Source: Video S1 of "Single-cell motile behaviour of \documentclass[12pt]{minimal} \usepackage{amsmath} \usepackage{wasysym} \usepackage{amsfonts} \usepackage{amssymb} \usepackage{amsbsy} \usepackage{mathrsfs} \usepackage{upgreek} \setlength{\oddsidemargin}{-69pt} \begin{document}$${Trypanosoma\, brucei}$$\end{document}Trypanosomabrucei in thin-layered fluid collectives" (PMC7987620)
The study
The authors adapt the trypanosome "social motility" assay, in which a concentrated drop of procyclic (tsetse fly midgut stage) Trypanosoma brucei is placed on a 0.4 % agarose gel and the colony forms finger-like projections. They film and track single cells inside the colonies.

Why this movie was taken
It belongs to the first close look at live cells in a projection tip on the gel, and tests whether mixing fluorescent and non-fluorescent cells makes single cells visible. Bright cells are AnTat 1.1 expressing cytosolic tdTomato; unlabelled wild-type AnTat 1.1 cells are not seen. The text cites a 1:20 dilution (5 % fluorescent) for this video; whether that ratio applies to this exact clip is not certain. Single greyscale panel, probably fluorescence stereo microscopy at about 27 °C. The printed clock runs from 0 to 83 s, about 0.3 s per distinct frame. Scale bar 10 µm.

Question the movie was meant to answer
How do individual trypanosomes move and orient in the interior of the projection and at its border, and does the border itself change over this time?

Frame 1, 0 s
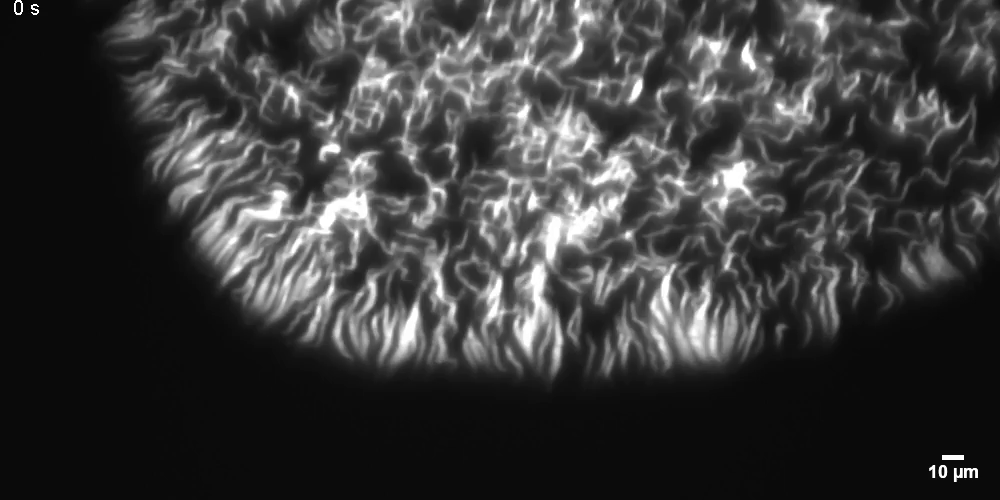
The system is a crowd of procyclic *Trypanosoma brucei*, the tsetse midgut stage, swimming in a thin fluid film at the tip of a colony projection on soft agarose. Each cell is a slender, flexible body with one flagellum attached along most of its length. From other work, bending waves usually run from the flagellar tip toward its base and pull the cell forward, tip first, while reversed beats let it back up or reorient. The fluid edge confines the cells, probably by surface tension, and the movie asks how they move inside this boundary and whether the boundary itself shifts.

At the start, the population is already in two arrangements. Along the border, tdTomato-expressing cells stand side by side as a palisade about one to two cell lengths deep, their long axes roughly perpendicular to the edge. Behind it, cells bend, cross and point in many directions, and the brightest clumps are probably overlapping cells. Dark gaps may hold unlabelled wild-type cells, so they need not be empty. The labelled cells look denser than I would expect at 5 %, though cell density is unknown. One frame cannot show beating, nor which end of the border cells faces outward.

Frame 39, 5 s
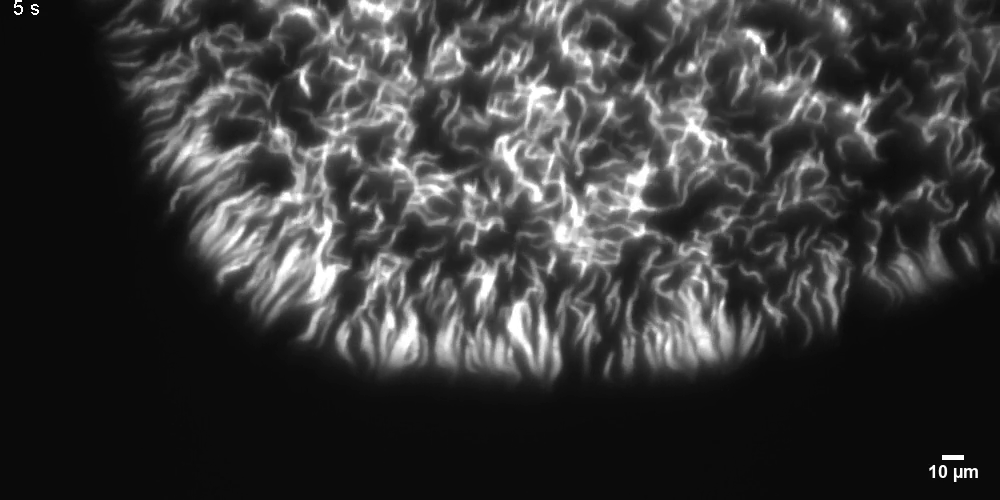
The trypanosomes now separate into two motility regimes, with freely rearranging cells inside and held cells at the border. In the interior, labelled cells bend, cross and change places so fast that the pattern is half changed after about 1 s and almost unrelated to its start by 5 s, when I can match no cell to its starting position. Dark gaps open and close within a few seconds, so the interior stays fluid rather than jammed. That fits active swimming with frequent reorientation, though cells pushing one another and local flow probably contribute.

Border cells still flex and shift slightly, but the palisade persists for much longer than the interior pattern, and several tight bundles and one narrow gap between them keep their places. These cells are probably beating while the fluid edge limits their advance and close neighbours limit turning. Along the front, the labelled edge creeps outward by about 2 µm in 5 s, while both flanks gain little or nothing. The cells may be pushing the fluid edge slowly against surface tension, or they may be moving up to an edge that already lay further out. Individual flagellar beats are too fast to follow at this frame interval, and which cell end faces outward remains unclear.

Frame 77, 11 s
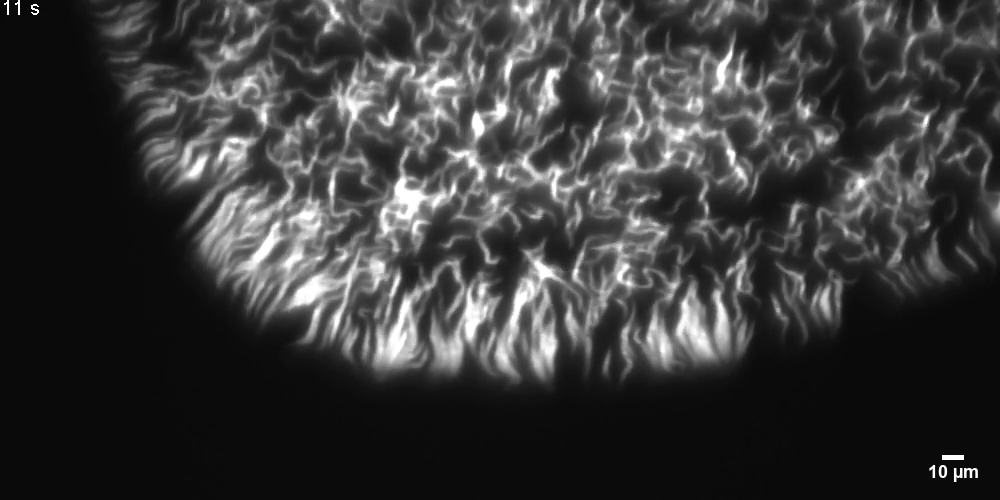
The border trypanosomes now regroup locally, although the palisade as a whole holds. On the left flank, two cell-free-looking pockets behind the border persist to about 8 s, then fill as labelled cells move in. Over the next seconds the adjacent border cells gather into two tighter bundles with a dark cleft between them, and another small gap opens further down the edge. Steric crowding and fluid coupling between beating neighbours probably draw cells into such bundles, but the clefts may contain unlabelled cells, so they need not mark an indented fluid edge.

Along the front of the tip, bundles and the narrow gap noted earlier keep their places, and the labelled edge continues its slow creep, gaining only about 1 µm in this interval. The interior keeps remixing. From about 8 s, labelled cells thin out just behind the front palisade, leaving single sinuous cells visible there. This suggests limited exchange with the palisade, though I cannot follow any cell joining or leaving it.

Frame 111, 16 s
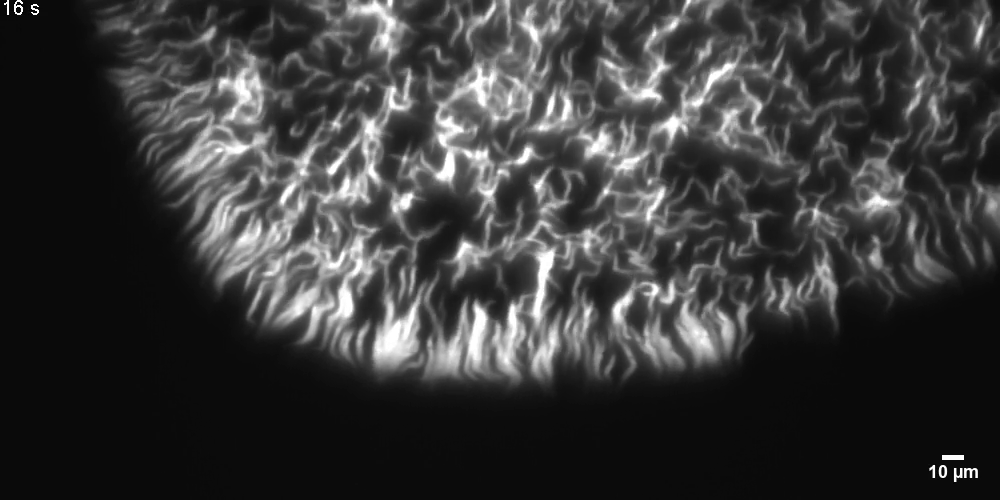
The palisade repairs its own gaps while its front keeps creeping outward. On the left flank, the cleft between the two bundles closes between about 12 and 13 s, and the trypanosomes there spread into an evenly spaced, parallel row. Bundling is therefore reversible within seconds, as expected if beating neighbours are only transiently coupled rather than stuck together. At the front, the labelled edge gains roughly another 2 µm, while the flanks beside it gain less, so the tip may be bulging locally or its cells filling out toward an unseen fluid edge. The long-lived narrow gap partly fills with labelled cells, although a small notch remains. Further right, a straight bundle loosens into shorter, sinuous cells.

Behind the front, a depleted pocket opens by about 14 s and is still there at 16 s, longer-lived than most interior gaps; unlabelled cells may occupy it. Beside it, a clump of labelled cells draws out by 16 s into a straight strand pointing at the palisade. These cells are probably aligning with the border cells, but I cannot see them join. Elsewhere, rounded tangles suggest cells curling around one another, though sustained rotation is not shown.

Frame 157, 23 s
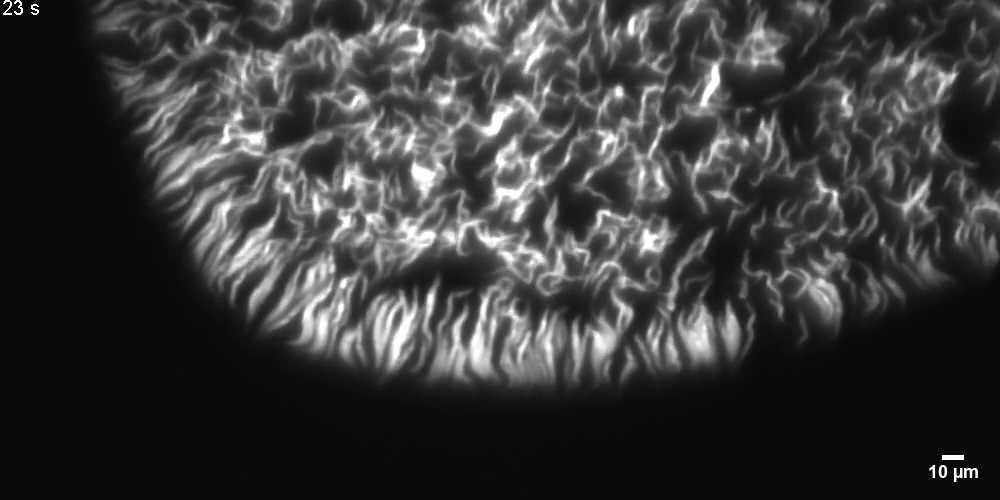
The border population becomes more sharply separated from the interior, while its edge continues to edge outward by about 1 to 2 µm at the front and somewhat more on the left flank. By 21 s, a band poor in labelled cells opens along the inner face of the front palisade and persists to 23 s, bounded inward by a tangled row of cells. Cells are probably being retained at the edge, with little exchange across this zone, although unlabelled trypanosomes may fill it. The remaining front notch closes, and past the right corner loose sinuous border cells gather into a parallel bundle. The strand pointing at the palisade breaks up by about 18 s, so its alignment was transient.

One unusually bright, compact body can now be followed from about 17 to 23 s, possibly a contracted cell or a tight cluster. It turns repeatedly but drifts only about 10 µm while its neighbours rearrange. That argues against strong bulk flow there, and suggests the remixing comes mainly from the cells' own swimming and jostling.

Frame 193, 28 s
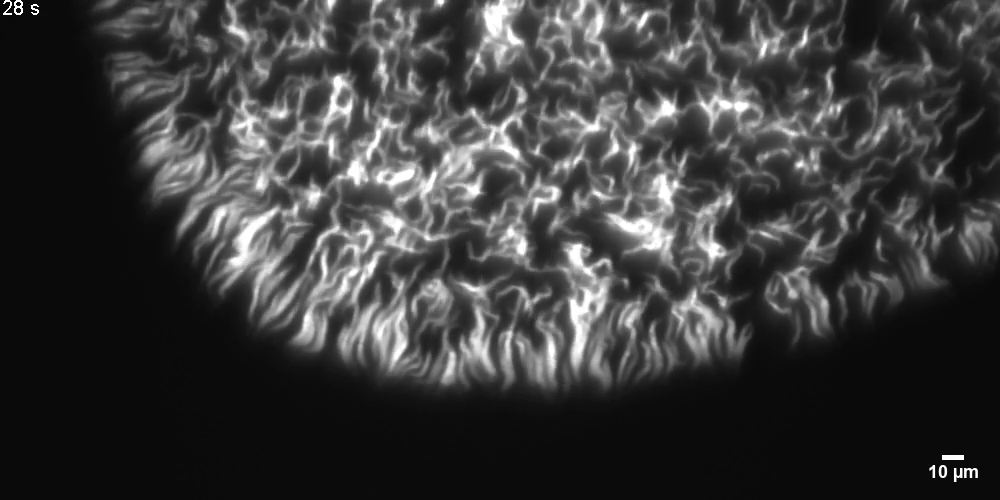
The trypanosomes begin to reconnect the border with the interior, as the front's slow outward creep slows to about 1 µm over this interval. The front's labelled edge now lies about 7 µm beyond its starting line, whereas the right flank has not advanced, which a simple sideways drift of the field would not produce. From about 24 to 25 s, sinuous labelled cells spread across parts of the depleted band behind the front. The dark zone narrows, widens again near 27 s, then breaks into pockets, and by 28 s a bright strand joins an interior clump to the palisade. The earlier separation was therefore transient, which weakens my suggestion of little exchange, though I cannot follow any cell into the border row.

The front palisade loosens from dense straight bundles into more separate, wavy cells, and a loop of cells curls at its inner face. On the left flank the opposite happens: the row regroups into tight bundles with dark clefts by 27 to 28 s. Local crowding and coupling between beating neighbours thus probably change repeatedly along the edge.

The bright compact body seems to open into an arc around 26 to 27 s, which fits a folded cell or a loosening cluster.

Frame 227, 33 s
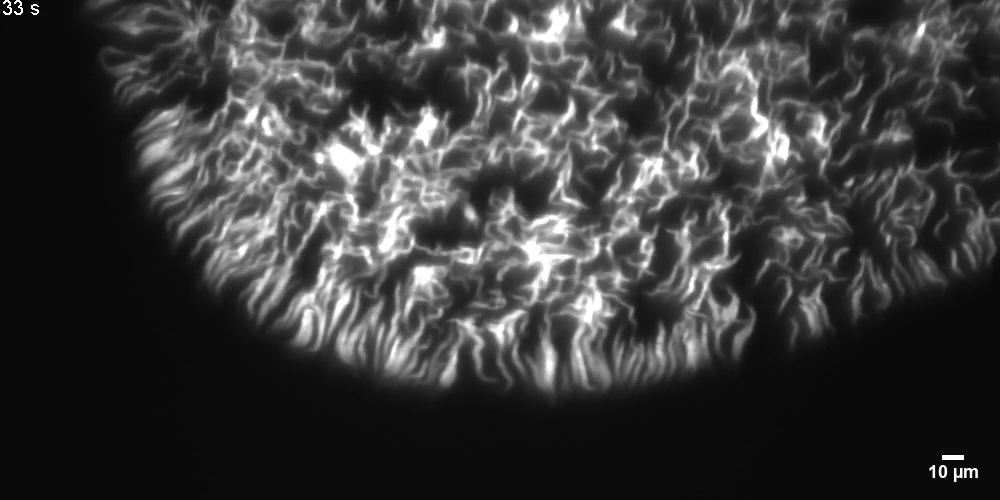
The interior trypanosomes close the depleted band behind the front, then clump again, while the palisade keeps its orientation and the fluid edge shows no measurable advance. By 30 to 31 s labelled cells form a fairly even mesh reaching the border row, so the separation seen at 21 to 23 s lasted only several seconds. From about 32 s cells gather into bright tangles, many lying roughly parallel to the edge, and large dark pockets open around them by 33 s. Mutual obstruction and coupled swimming probably drive this clumping, although unlabelled cells may fill the pockets. Near 33 s, curved cells briefly form a ring that is gone in the last frame, so it does not show a sustained vortex.

At the front, the strand joining interior to palisade shortens into border bundles, and a narrow cleft opens between neighbouring bundles. The left-flank bundle stays tight, while a cell-poor gap past the right corner persists throughout, showing that border arrangements outlast interior ones.

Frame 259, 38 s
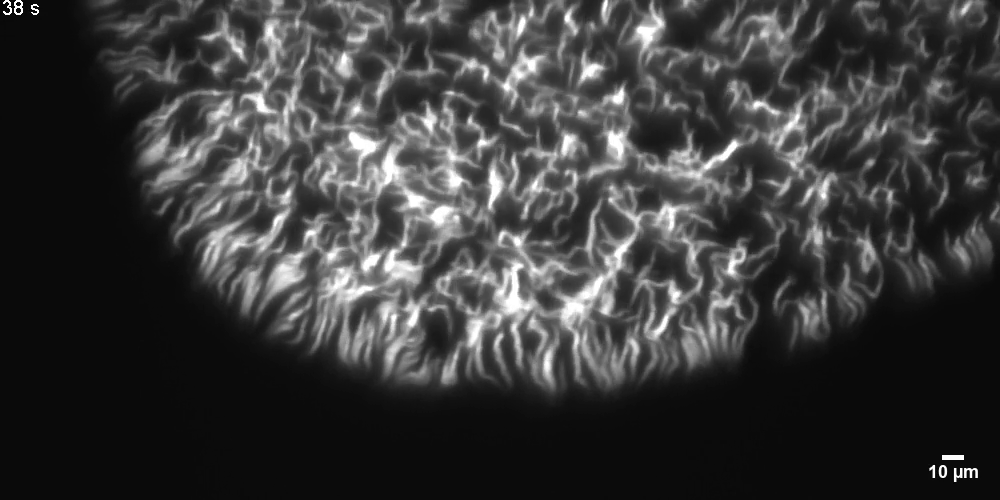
The trypanosomes disperse their interior clumps again, and a tight border bundle opens out on the left flank, while the fluid edge still shows no measurable advance. The tangles lying parallel to the edge loosen by 35 to 36 s into a mesh of crossing cells, and the large pockets break up. Two bright clumps persist near their places, however, one deep on the left side and one, clearest from 36 s, just behind the front palisade. The interior thus remixes unevenly, and cells may still come and go within these clumps.

On the left flank, the tight bundle opens from about 35 s into a fan of wavy, roughly parallel cells. The fan does not carry border order deeper into the colony: cells stay mostly perpendicular to the edge within about 30 µm of it, and order fades beyond that much as before. Contact with the edge and crowding therefore probably align only the outermost one or two cell lengths.

Behind the front, a new pocket opens around 36 to 37 s and persists, while the adjacent palisade row becomes more evenly spaced. Unlabelled cells may occupy the pocket. The gap past the right corner also remains.

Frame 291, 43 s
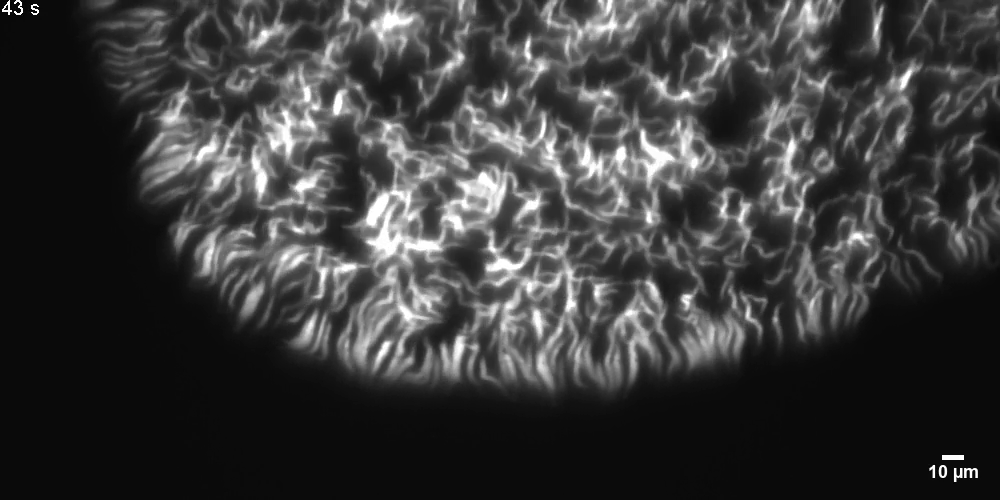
The trypanosomes now begin to reoccupy the long-lived gap in the border past the right corner, so even the most durable vacancy at the edge is temporary. Its sharp sides hold until about 41 s. A bright, wavy cell at the inner end of the bundle beside the corner then slides past that bundle into the gap, and on the gap's far side another slender cell peels away from the neighbouring bundle. By 43 s these few cells stand separately in the gap, roughly perpendicular to the edge, with dark space between them. Neighbours and cells just behind the palisade thus supply the newcomers, and contact with the boundary probably turns them. The fluid edge does not measurably advance.

Just behind the front, cells gather by 40 s into a compact tangle that stays near its place until about 42 s, then loosens by 43 s. Its reversibility argues against lasting adhesion and fits temporary entanglement of beating cells. The nearby pocket noted at 38 s closes by about 40 s, and another opens there by 42 s. Deeper in, cells regroup into bright bundles with large pockets beside them.

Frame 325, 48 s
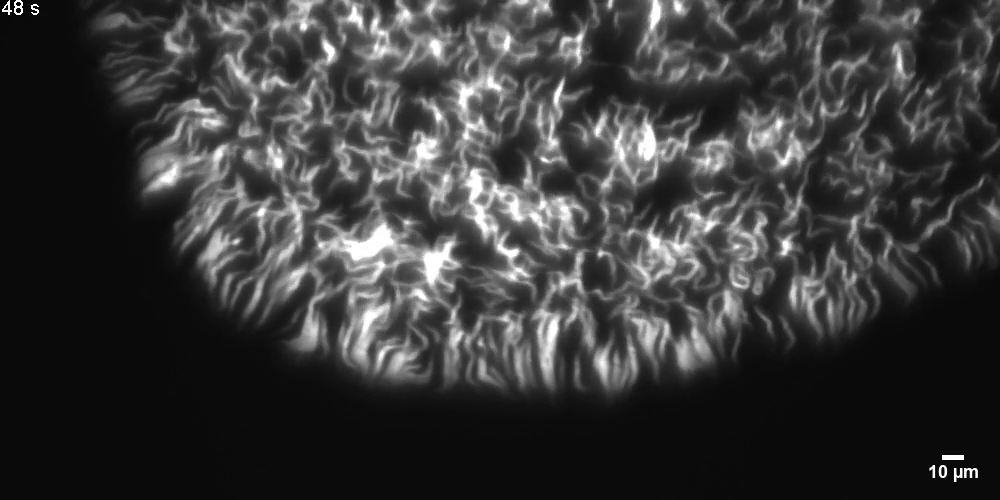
The trypanosomes keep forming temporary clusters in the interior, and one now lasts for seconds, while the fluid edge still shows no measurable advance. Deep behind the front, labelled cells draw into a branched strand by 45 s, compact into a bright clump by 46 s, then splay into a brush of roughly parallel cells around a core that stays in place to 48 s. Mutual obstruction probably slows dispersal, although cells may exchange within it. A large pocket opens beside the clump by 48 s, whereas one just behind the front, open at 44 to 45 s, fills again.

On the left flank, border cells regather into a tight bundle above a dark cleft, near where this happened before, so local crowding or edge shape may favour bundling there. At the front, a few border cells bend along the edge, as if deflected by it. Past the right corner, only a few slender cells occupy the former gap, so it recovers slowly. Nearby, tightly curled cells show how far the body can flex.

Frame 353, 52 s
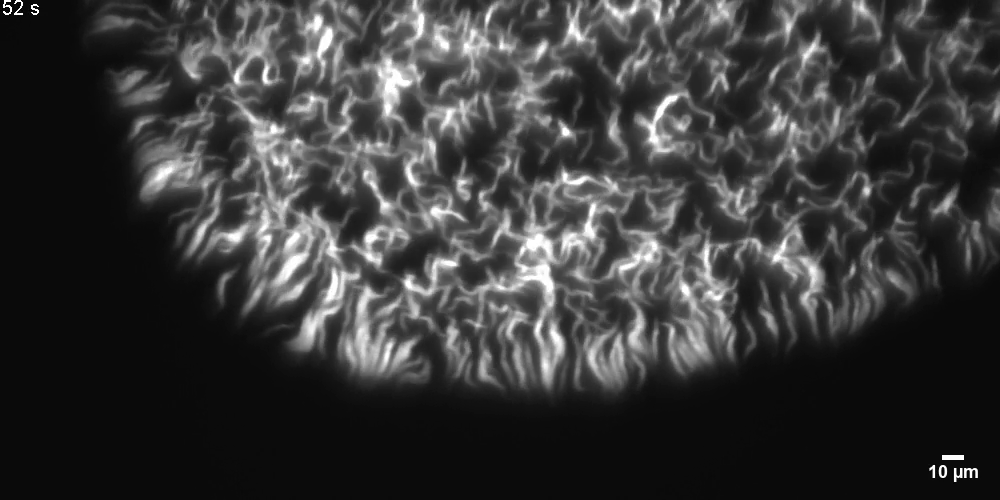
The trypanosomes dissolve one set of interior clumps and build another within seconds, while the fluid edge still shows no measurable advance. Two bright clumps behind the left part of the front merge and unravel by 49 s into wavy, roughly parallel cells, then disperse by 50 s. Nearby, a palisade bundle brightens at about 50 s, and a tangle forms at its inner end by 51 s. By 52 s the tangle loosens into a strand continuous with the bundle. Border cells probably obstruct and align arriving swimmers, though I cannot see which way cells move along the strand.

The deep clump loses its surrounding brush by about 50 s, but its slender core stays nearly in place and opens into an arc by 52 s. The arc is about one cell length long, so the core may be one folded cell or a few coupled cells rather than a large jam. The tight left-flank bundle persists throughout, again outlasting most interior arrangements.

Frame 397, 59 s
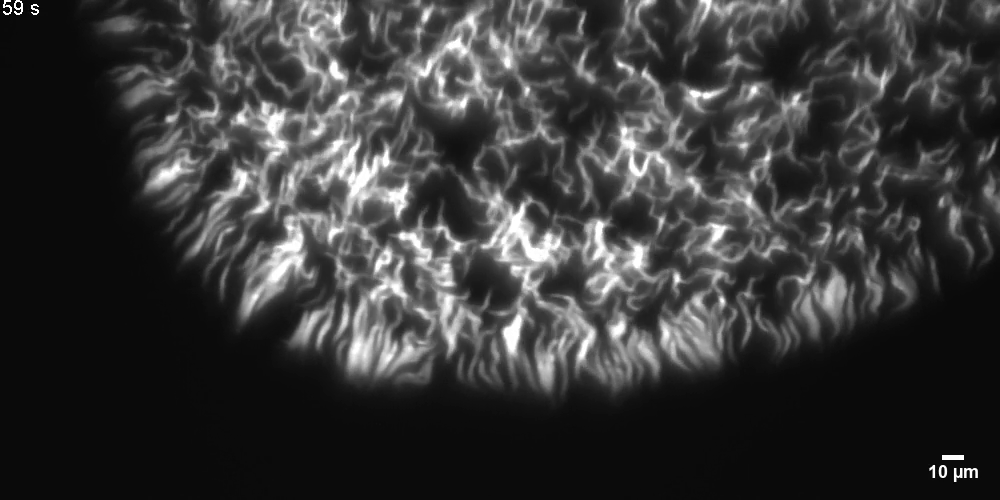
The trypanosomes now visibly recruit cells from the interior into the border, and then build a new interior jam, while the fluid edge still shows no measurable advance. From about 53 s the strand linking the tangle to the palisade pulls free of the tangle and shortens outward by roughly 10 to 15 µm, until by 55 s it lies on the inner end of the bundle, whose cells buckle. Beside it, a cell lying at a shallow angle to the edge at 53 s moves outward a similar distance and swings to stand perpendicular among the border cells by about 54.5 s. Joining the palisade thus involves swimming in and turning, probably guided by contact with neighbours.

Behind the middle of the front, labelled cells gather into a loose band by 55 s, compact into a bright clump by 58 s, and begin to splay apart at 59 s. Large pockets open beside and below it, so cells probably obstruct one another rather than stick, although unlabelled cells may fill the pockets. Deeper in, another clump at 57 s opens into a ring by 58 s that is partly broken at 59 s, too brief to show sustained rotation.

Along the border, bundles tighten toward the right corner and between the left flank and front. The older left-flank bundle and a narrow front cleft persist, so border order again outlasts interior clumps.

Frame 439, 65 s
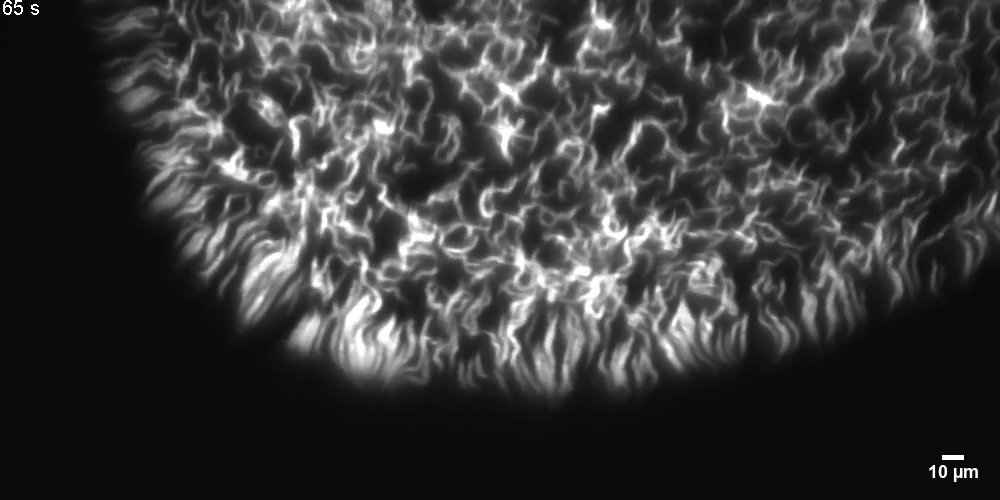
The trypanosomes leave one interior vacancy open for about 6 s, much longer than most, while the fluid edge shows no measurable advance. Two pockets inward of the left part of the front merge by 60 s and widen by 61 s. Labelled cells then enter from around it and divide it, but a smaller pocket remains at 65 s. Slow refilling probably reflects cells obstructing one another at its rim, although unlabelled cells may occupy it.

The jam behind the middle of the front breaks up by about 62 s, while tangles form between the pocket and the left flank at 61 to 62 s and then loosen. Toward the right, a ring of cells at 64 s becomes a compact clump by 65 s, so a ring can also precede clumping.

Two border bundles loosen in turn. The long-lived one on the left flank spreads into separate wavy cells by about 62 s. The younger one, between the left flank and the front, stays tight to about 62 s and opens from 63 s into wavy, parallel cells, yet the wide cleft beside it stays. Bundling is thus reversible, whereas the cleft may be fixed by the edge's local shape. At the front, another cleft opens by 61 s and persists.

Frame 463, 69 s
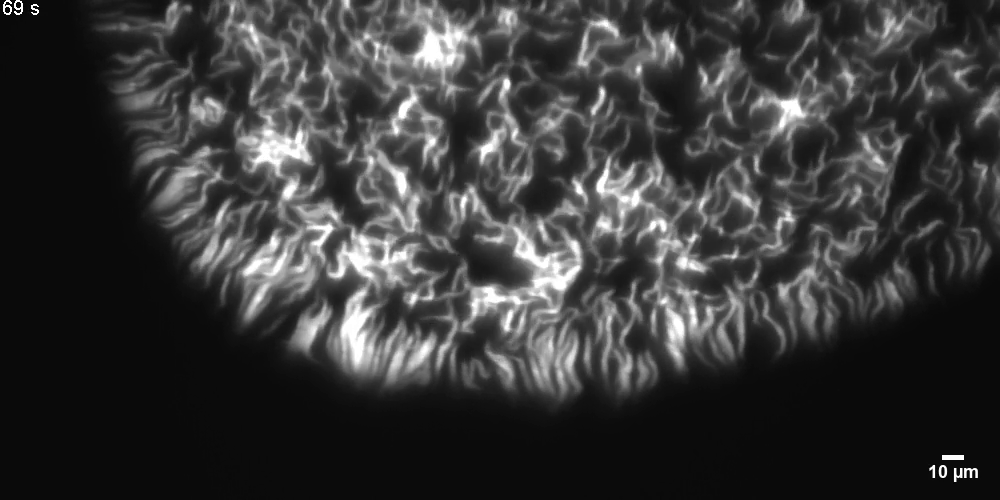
The trypanosomes build another jam behind the middle of the front, and this time a sharply bounded vacancy opens beside it. Labelled cells gather into a slanting band by 66 s and compact into a clump lying against the palisade's inner face by 67 s. A pocket then opens on the clump's left side at 68 s and widens to roughly 30 to 40 µm by 69 s, with the clump drawn out along its rim. Because the jam comes first, cells leaving the pocket were probably held up there, although unlabelled cells pushing outward could also clear such a space.

Meanwhile labelled cells divide the older pocket by about 67 s, so that vacancy also closes. New clumps form inside the left flank and deeper in by 69 s. The clump toward the right shifts about 14 µm along the colony, mostly between 66 and 67 s, then holds its place, so it moves in bursts rather than with a steady flow.

Right of the front, border cells become more evenly spaced and parallel despite the adjacent jam. The left-flank cleft remains, and the fluid edge shows no measurable advance.

